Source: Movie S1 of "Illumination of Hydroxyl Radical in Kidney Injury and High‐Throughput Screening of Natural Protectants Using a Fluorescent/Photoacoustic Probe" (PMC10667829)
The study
The authors make CDIA, a near-infrared probe designed to become fluorescent when it reacts with hydroxyl radical, and test it in cultured cells and in mice with drug-induced kidney injury.

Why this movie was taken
It is a time-lapse check of the probe signal during live confocal imaging. The cells are most likely HK-2 (human kidney proximal tubule line), probably treated with the kidney-toxic drug cisplatin; the movie legend states neither cell type nor treatment. Four panels, which carry no channel labels: top left, red, CDIA (excited at 640 nm, collected at 650–750 nm); top right, blue, Hoechst 33342, a DNA dye marking nuclei (405 nm, 420–480 nm); bottom left, apparently transmitted light; bottom right, merge. The printed clock runs from 0 to 14:45 (min:s); the frame interval is not stated. Scale bar 20 µm.

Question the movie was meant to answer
During repeated imaging, does the brightness or location of the CDIA and Hoechst signals change, and if so how in each channel?

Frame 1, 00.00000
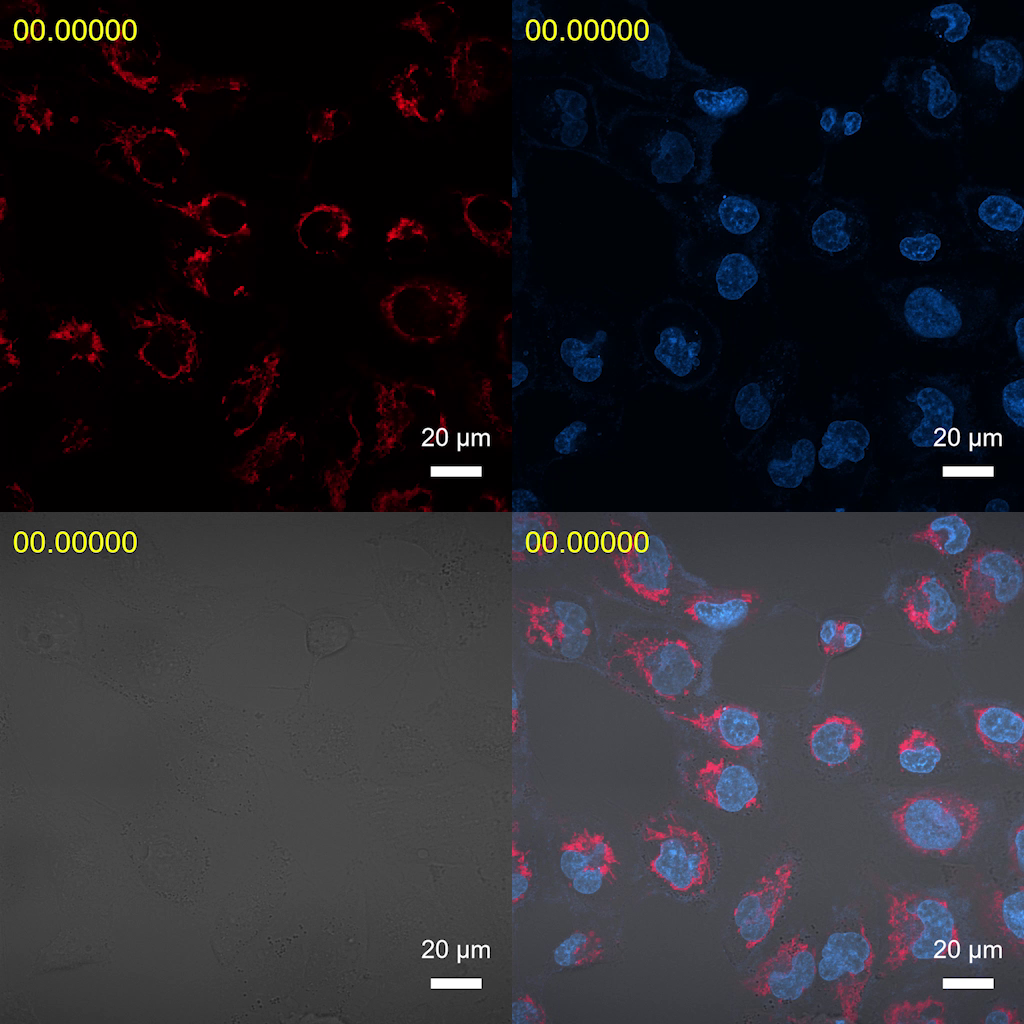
These are adherent cells, most likely HK-2 proximal tubule cells. In the kidney, such cells depend on dense mitochondria to power solute reabsorption, and they take up cisplatin readily. Cisplatin is known to crosslink DNA and disturb mitochondrial respiration; leaked superoxide becomes hydrogen peroxide, which iron can convert to hydroxyl radical. That radical reacts almost where it forms, so CDIA must be oxidised in place, but its fluorescent product may then move and bind elsewhere.

CDIA product is already present at the first time point, so the movie tests whether this signal and Hoechst hold steady under repeated illumination, rather than showing the probe first switch on. CDIA fluorescence forms granular, thread-like networks hugging the nuclei and leaves the nuclei dark, which suggests mitochondria, though no organelle marker confirms it. Its intensity differs between cells, perhaps reflecting radical load, probe uptake or focal height.

Hoechst fills the nuclei, with only faint haze in the cytoplasm and along cell margins. Many nuclei are indented or lobed, some with small buds, and one small cell, already compact and held by a thin tether and a few fine processes, contains two separate nuclear bodies. These shapes fit genotoxic stress, but a recent division could explain the pair, and without an untreated control they do not prove cisplatin injury. Most other cells are spread. In transmitted light the cell with the most irregular nucleus already has a rounded compartment about 5 µm across beside that nucleus, probably a vacuole.

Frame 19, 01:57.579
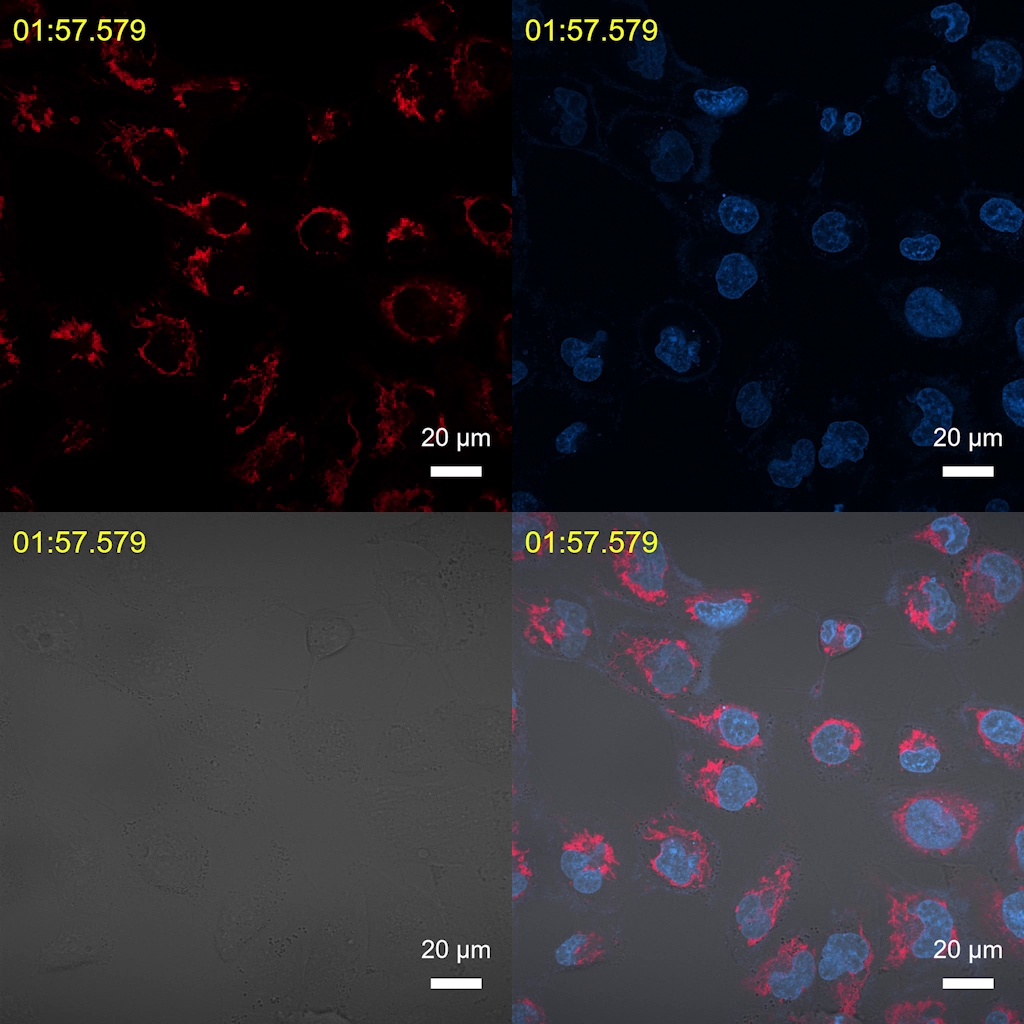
Over these two minutes the cells keep the CDIA product on the same perinuclear networks at about the same brightness, with nuclei still dark. The product is therefore retained rather than washing out or spreading, and any new oxidation by hydroxyl radical is small, or is balanced by bleaching or loss. Individual threads shift only slightly, as expected if they are mitochondria moving in living cells.

Hoechst stays in the nuclei but has already lost about 15% of its signal, by a similar fraction in nearly every nucleus and with no rise in the cytoplasm. Bleaching by the 405 nm light is the likeliest cause. DNA loss would not dim so many nuclei together this fast, and the steady CDIA detail argues against a large focus drift.

The cell with the irregular nucleus draws in one margin by about 4 µm while its CDIA falls slightly, so it is probably beginning to contract. The small cell with two nuclear bodies keeps its tapered outline and its tether.

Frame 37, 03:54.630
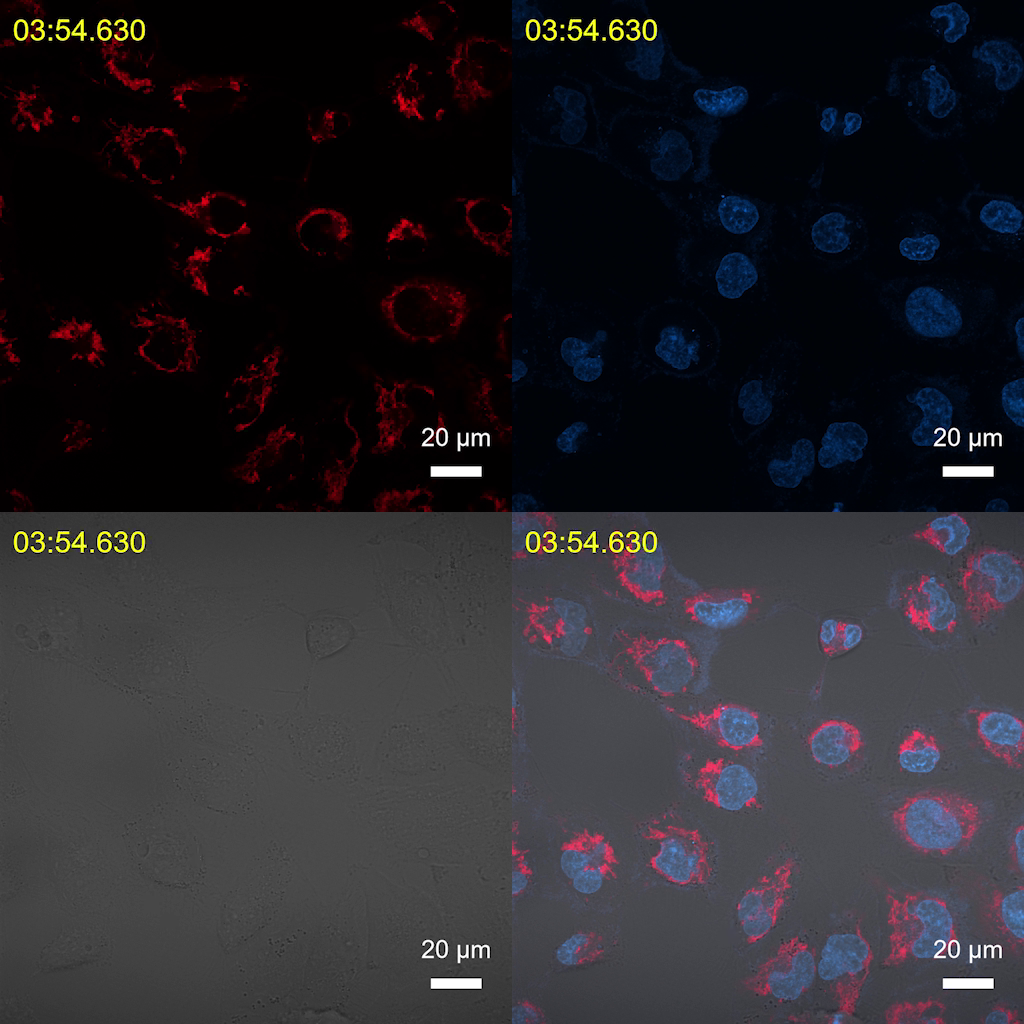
Most cells continue to hold the CDIA product on the same perinuclear networks, and their nuclei stay dark. Signal over the whole field is up by only about 3%, although a few cells, including the small tethered one, have gained 10–15%. Nearly four minutes of repeated scanning has therefore not driven strong oxidation or visible bleaching, and slow gain could be offsetting slow loss. One compact cell near the middle of the field behaves differently: in the last half minute its sharp CDIA ring begins to blur on one side while its total signal stays the same. Product leaving its threads for the nearby cytosol, or organelles tilting out of the section, could do this. In the cell with the irregular nucleus, fine threads on one flank fade as the cell contracts.

Hoechst has now lost about a fifth of its signal across the nuclei, while chromatin texture, lobes and buds keep their form. This shared loss without cytoplasmic gain again favours dye bleaching over DNA loss or leakage.

The small cell keeps its tapered outline and tether, with two separate nuclear bodies and no blebbing or fragmentation.

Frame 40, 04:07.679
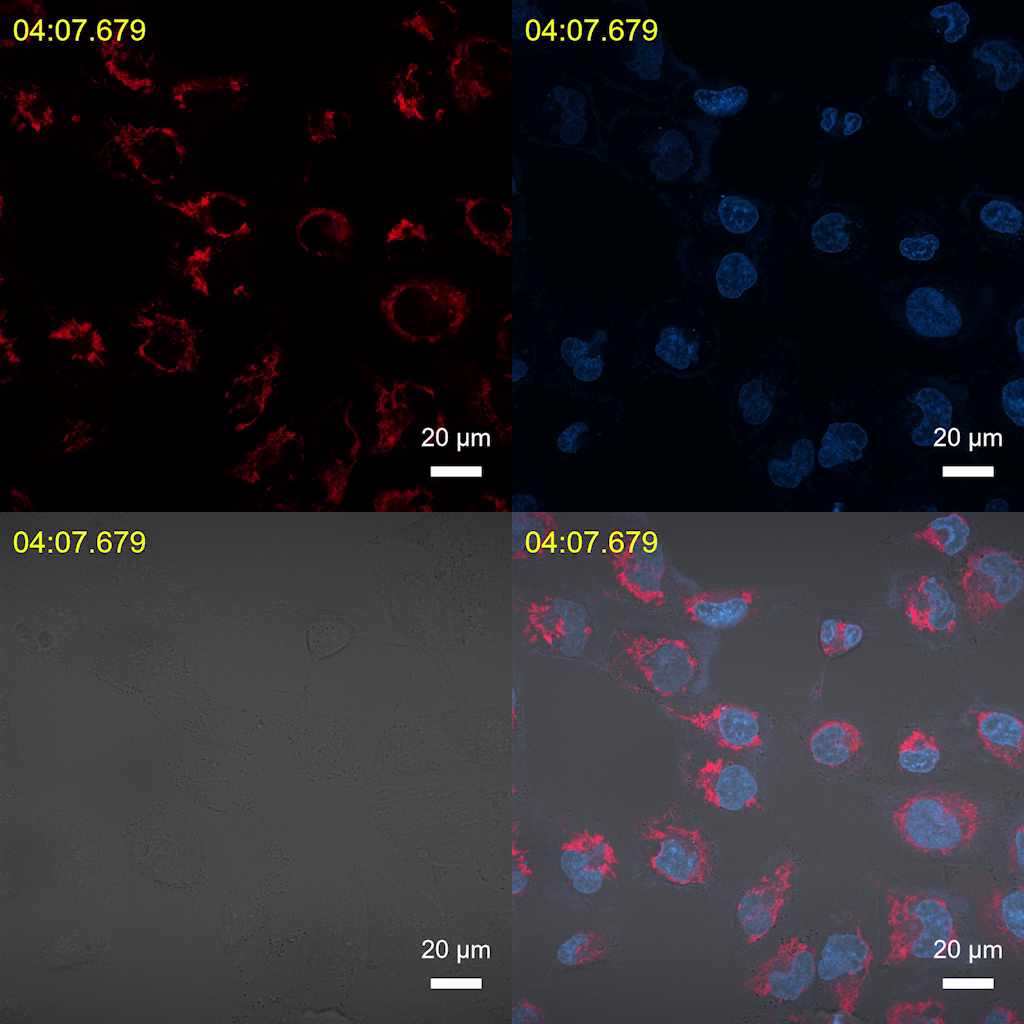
The compact cell near the middle of the field goes on losing its CDIA pattern. Within these 13 seconds its ring around the nucleus loses roughly another fifth of its starting thread contrast and about a tenth of its signal, and a haze spreads from the side that blurred first. Its neighbours keep sharp networks at the same brightness, so the change belongs to this cell and is not a drift of the whole field. If the ring is mitochondria and they hold the product by membrane potential, a depolarisation releasing product into the cytosol would explain haze replacing threads; organelles moving out of the section would explain the dimming but less simply the haze. No potential marker separates them.

Elsewhere the cells retain the product on perinuclear networks with dark nuclei, and no general burst of oxidation appears.

Hoechst shows no clear further dimming over so short a time and does not spread into the cytoplasm. The small cell keeps its tether and two separate nuclear bodies.

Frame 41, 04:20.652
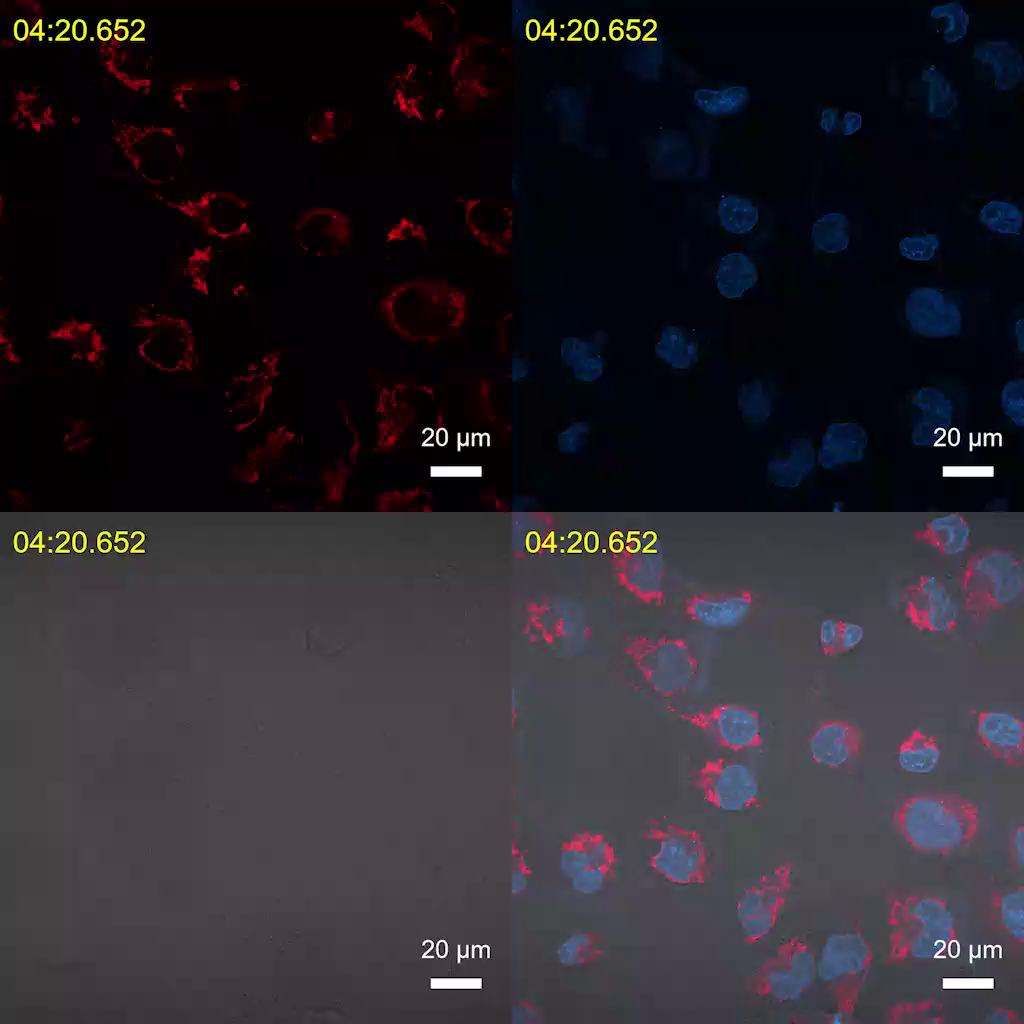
The compact cell's CDIA ring has now given way almost entirely to a broad haze beside its nucleus. Its next neighbour keeps a bright, sharply bounded CDIA cap in the same frame, so the general loss of detail here cannot account for the whole change, and the cell's own release or displacement of product is probably continuing. The other cells keep the product on the same perinuclear networks with dark nuclei, with no sign of a field-wide burst of oxidation or release.

Fine CDIA threads, chromatin texture, faint cytoplasmic Hoechst haze and the cell outlines all soften together in this frame. Video compression explains this better than mitochondrial fragmentation or chromatin change, because nuclear shapes and positions hold. The sudden extra step in Hoechst dimming is partly compression too, but the steady loss before it was seen in fully detailed frames and remains a real change. The small cell's tether nearly vanishes for the same reason, so it cannot be called retraction, and its two nuclear bodies stay separate.

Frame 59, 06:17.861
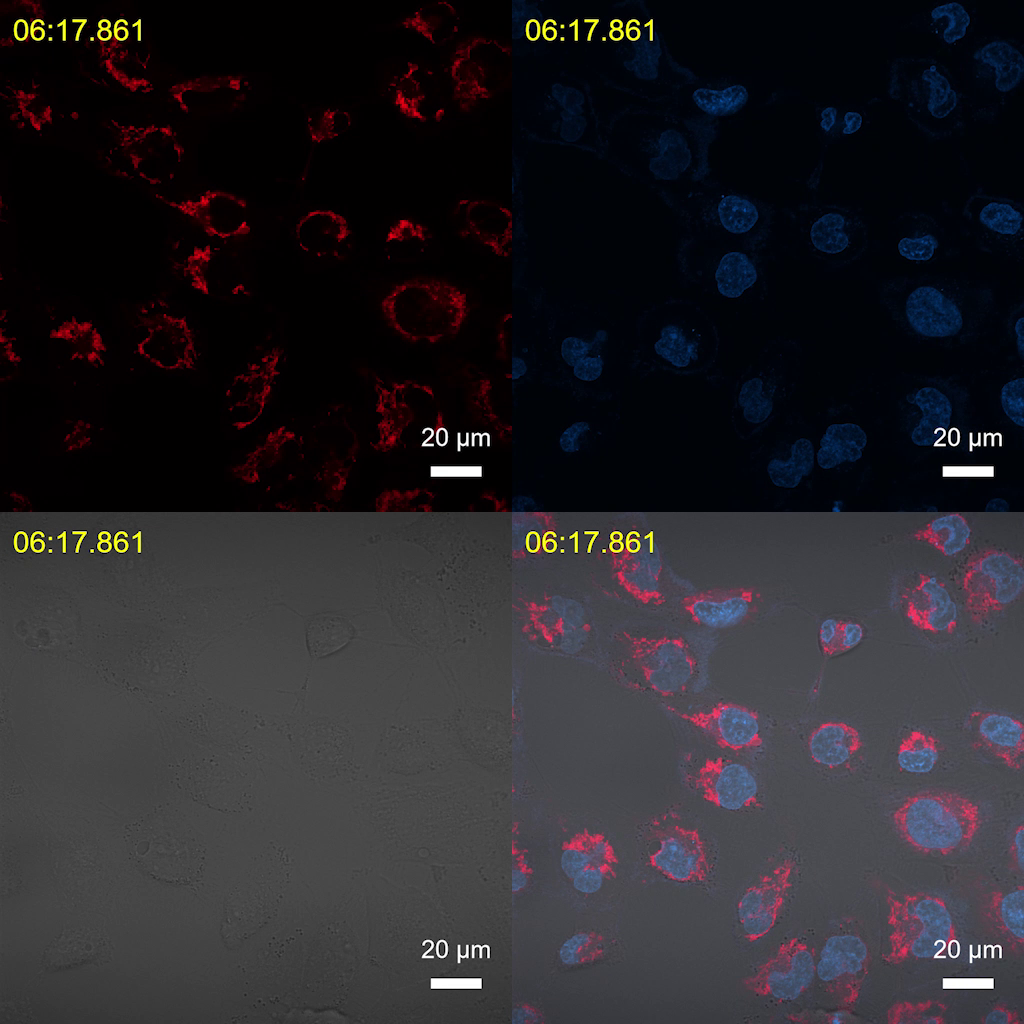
The compact cell regains its CDIA threads. It stays hazy until about 05:25, then a thread-like ring re-forms beside its indented nucleus by 06:17, though its total signal is still about 20% below the start. A transient depolarisation followed by recapture of part of the product fits this; a focus shift confined to one cell remains possible. A second cell, near the lower edge, follows a similar course: around 05:25 its long curved strand and its perinuclear network blur together, then dim. The shared timing suggests an event across that cell rather than one process leaving the optical section. Other cells retain CDIA on perinuclear networks with dark nuclei.

Several cells are contracting. An elongated cell pulls in its tapered end, and a cell at the edge of the field withdraws from its neighbours, leaving fine retraction fibres. In the cell with the irregular nucleus, CDIA leaves a clear gap around the rounded vacuole. Drug injury, light stress or the imaging conditions could drive contraction, and nothing here separates them.

Hoechst stays nuclear and has now lost over a third of its signal, consistent with continued bleaching, without new condensation. The small cell's tether is visible again and had not retracted; it carries faint CDIA signal.

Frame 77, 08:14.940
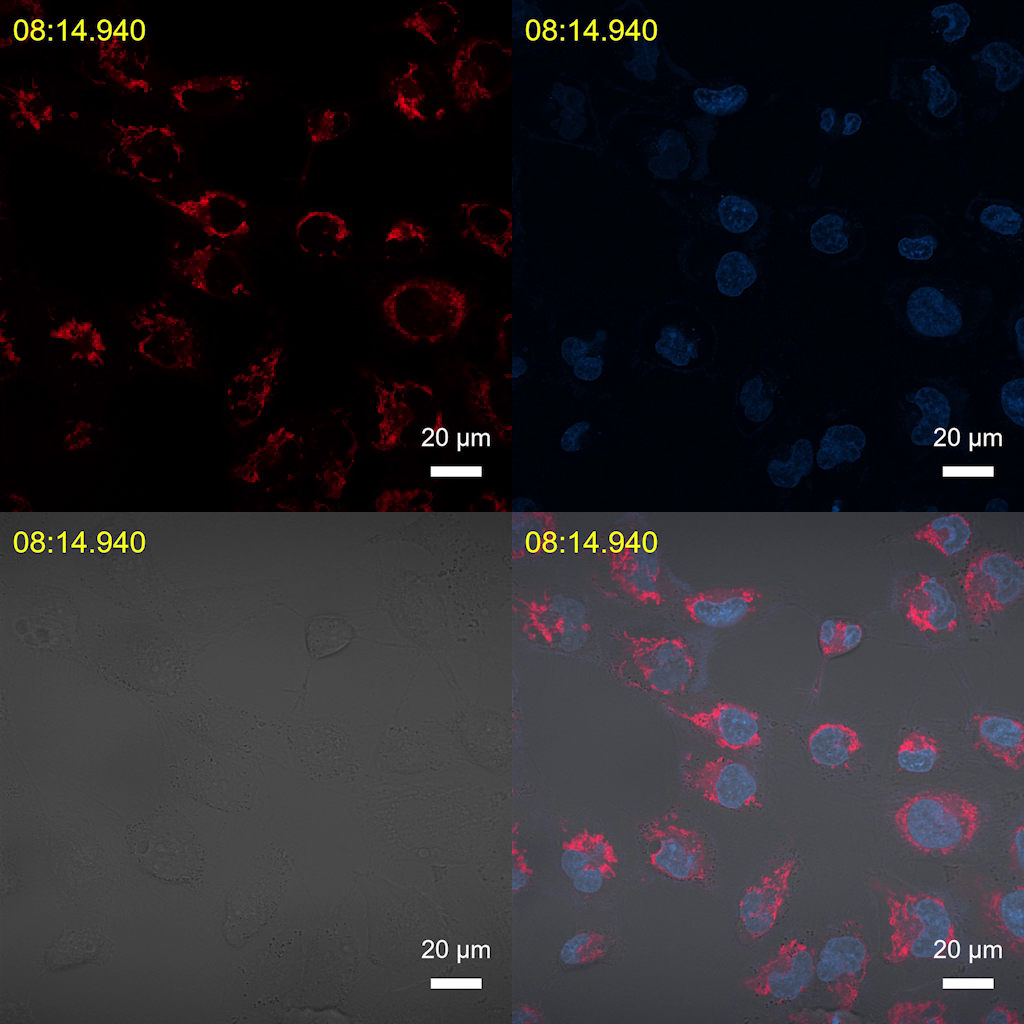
Three cells now lose the compact thread pattern of their CDIA signal within about half a minute, while most others keep theirs. The first, whose bright network had capped one side of its round nucleus, drops between 07:10 and 07:23, its dense clump giving way to a dimmer haze. By 07:36 the cell below it, with the irregular nucleus, turns hazy along one flank, and a cell in the upper left loses the sharp texture of the crescent beside its nucleus, then dims by about 15%.

If these networks are mitochondria, local depolarisation could be letting product leak into the cytosol, perhaps from drug injury or light stress; in other cells, illumination of a cationic dye can trigger such depolarisations (PMC4244163). Organelles swelling, fragmenting or moving out of focus could look similar, but sharp neighbours argue against whole-field defocus. No potential marker decides this. New oxidation alone would not explain the fading threads.

Contraction continues: the cell at the field's edge now has a crisp, rounded margin trailing fibres, and some nuclei, including the irregular one, have a smaller outline without bright condensation. Hoechst stays nuclear at a little over half its starting signal, consistent with bleaching. The small cell keeps its tether while its CDIA brightens steadily, mostly as diffuse signal.

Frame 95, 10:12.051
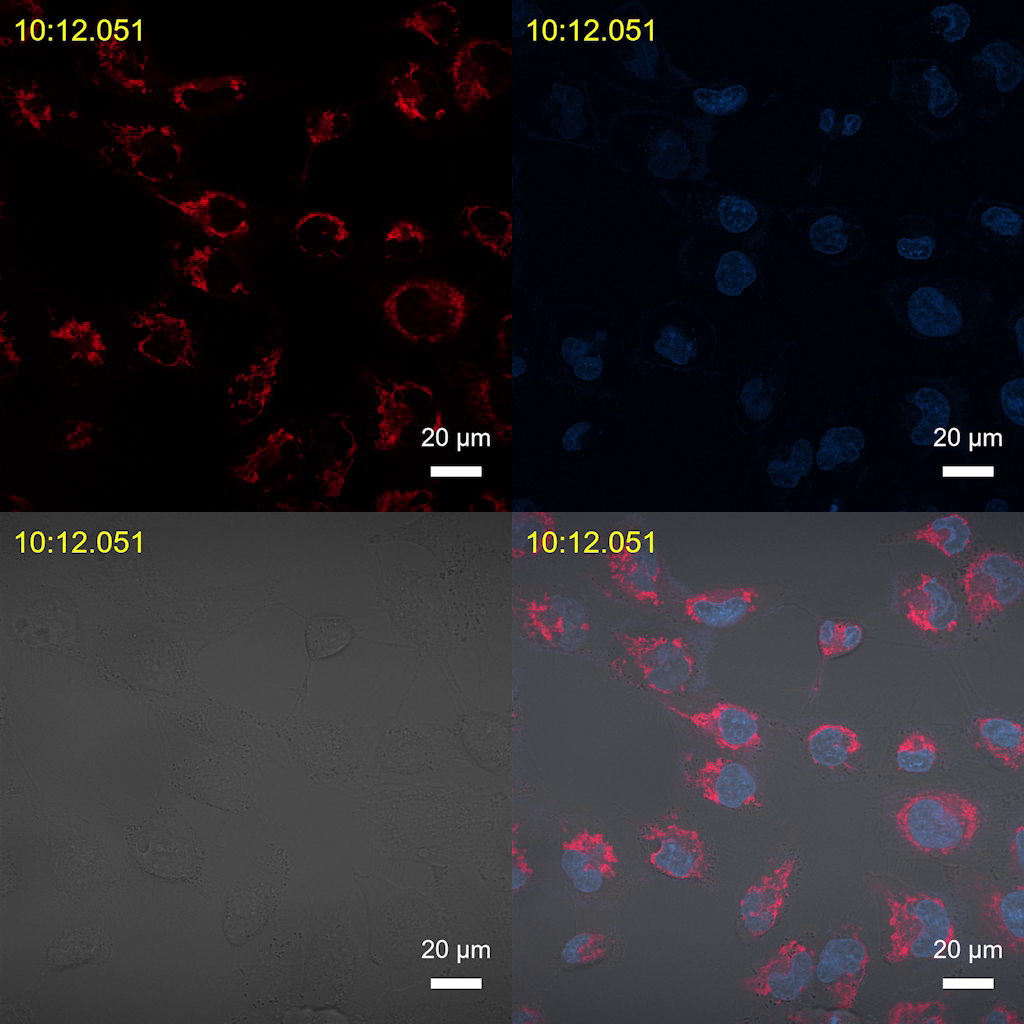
Two of the three hazy cells regain concentrated CDIA networks. Both begin to recover by about 09:07. The round-nucleus cell has nearly its former thread contrast by 10:00, with bright clumps again capping one side of the nucleus, while the irregular-nucleus cell recovers only partly along its flank. The upper-left cell stays hazy and dimmer, so its loss is not reversed so far.

If these are mitochondria and product retention depends on membrane potential, a transient depolarisation followed by repolarisation could release and then recapture the product. Organelles moving out of focus and back would also fit, and no potential marker separates the two. The different outcomes argue against one shared focus shift. Recovery makes lasting injury less likely in the round-nucleus cell, but not in the other two.

Elsewhere CDIA is slowly rising, mainly as diffuse cytoplasmic signal between the threads. Several cells are 25–40% brighter than at the start and the small tethered cell about 70%, while the compact cell remains dimmer. Continued oxidation, product spreading from organelles, or cells thickening as they contract could contribute. Hoechst is nuclear and has lost about half its signal, consistent with bleaching. The contracting cells keep their retraction fibres, and the small cell keeps its tether and two nuclear bodies.

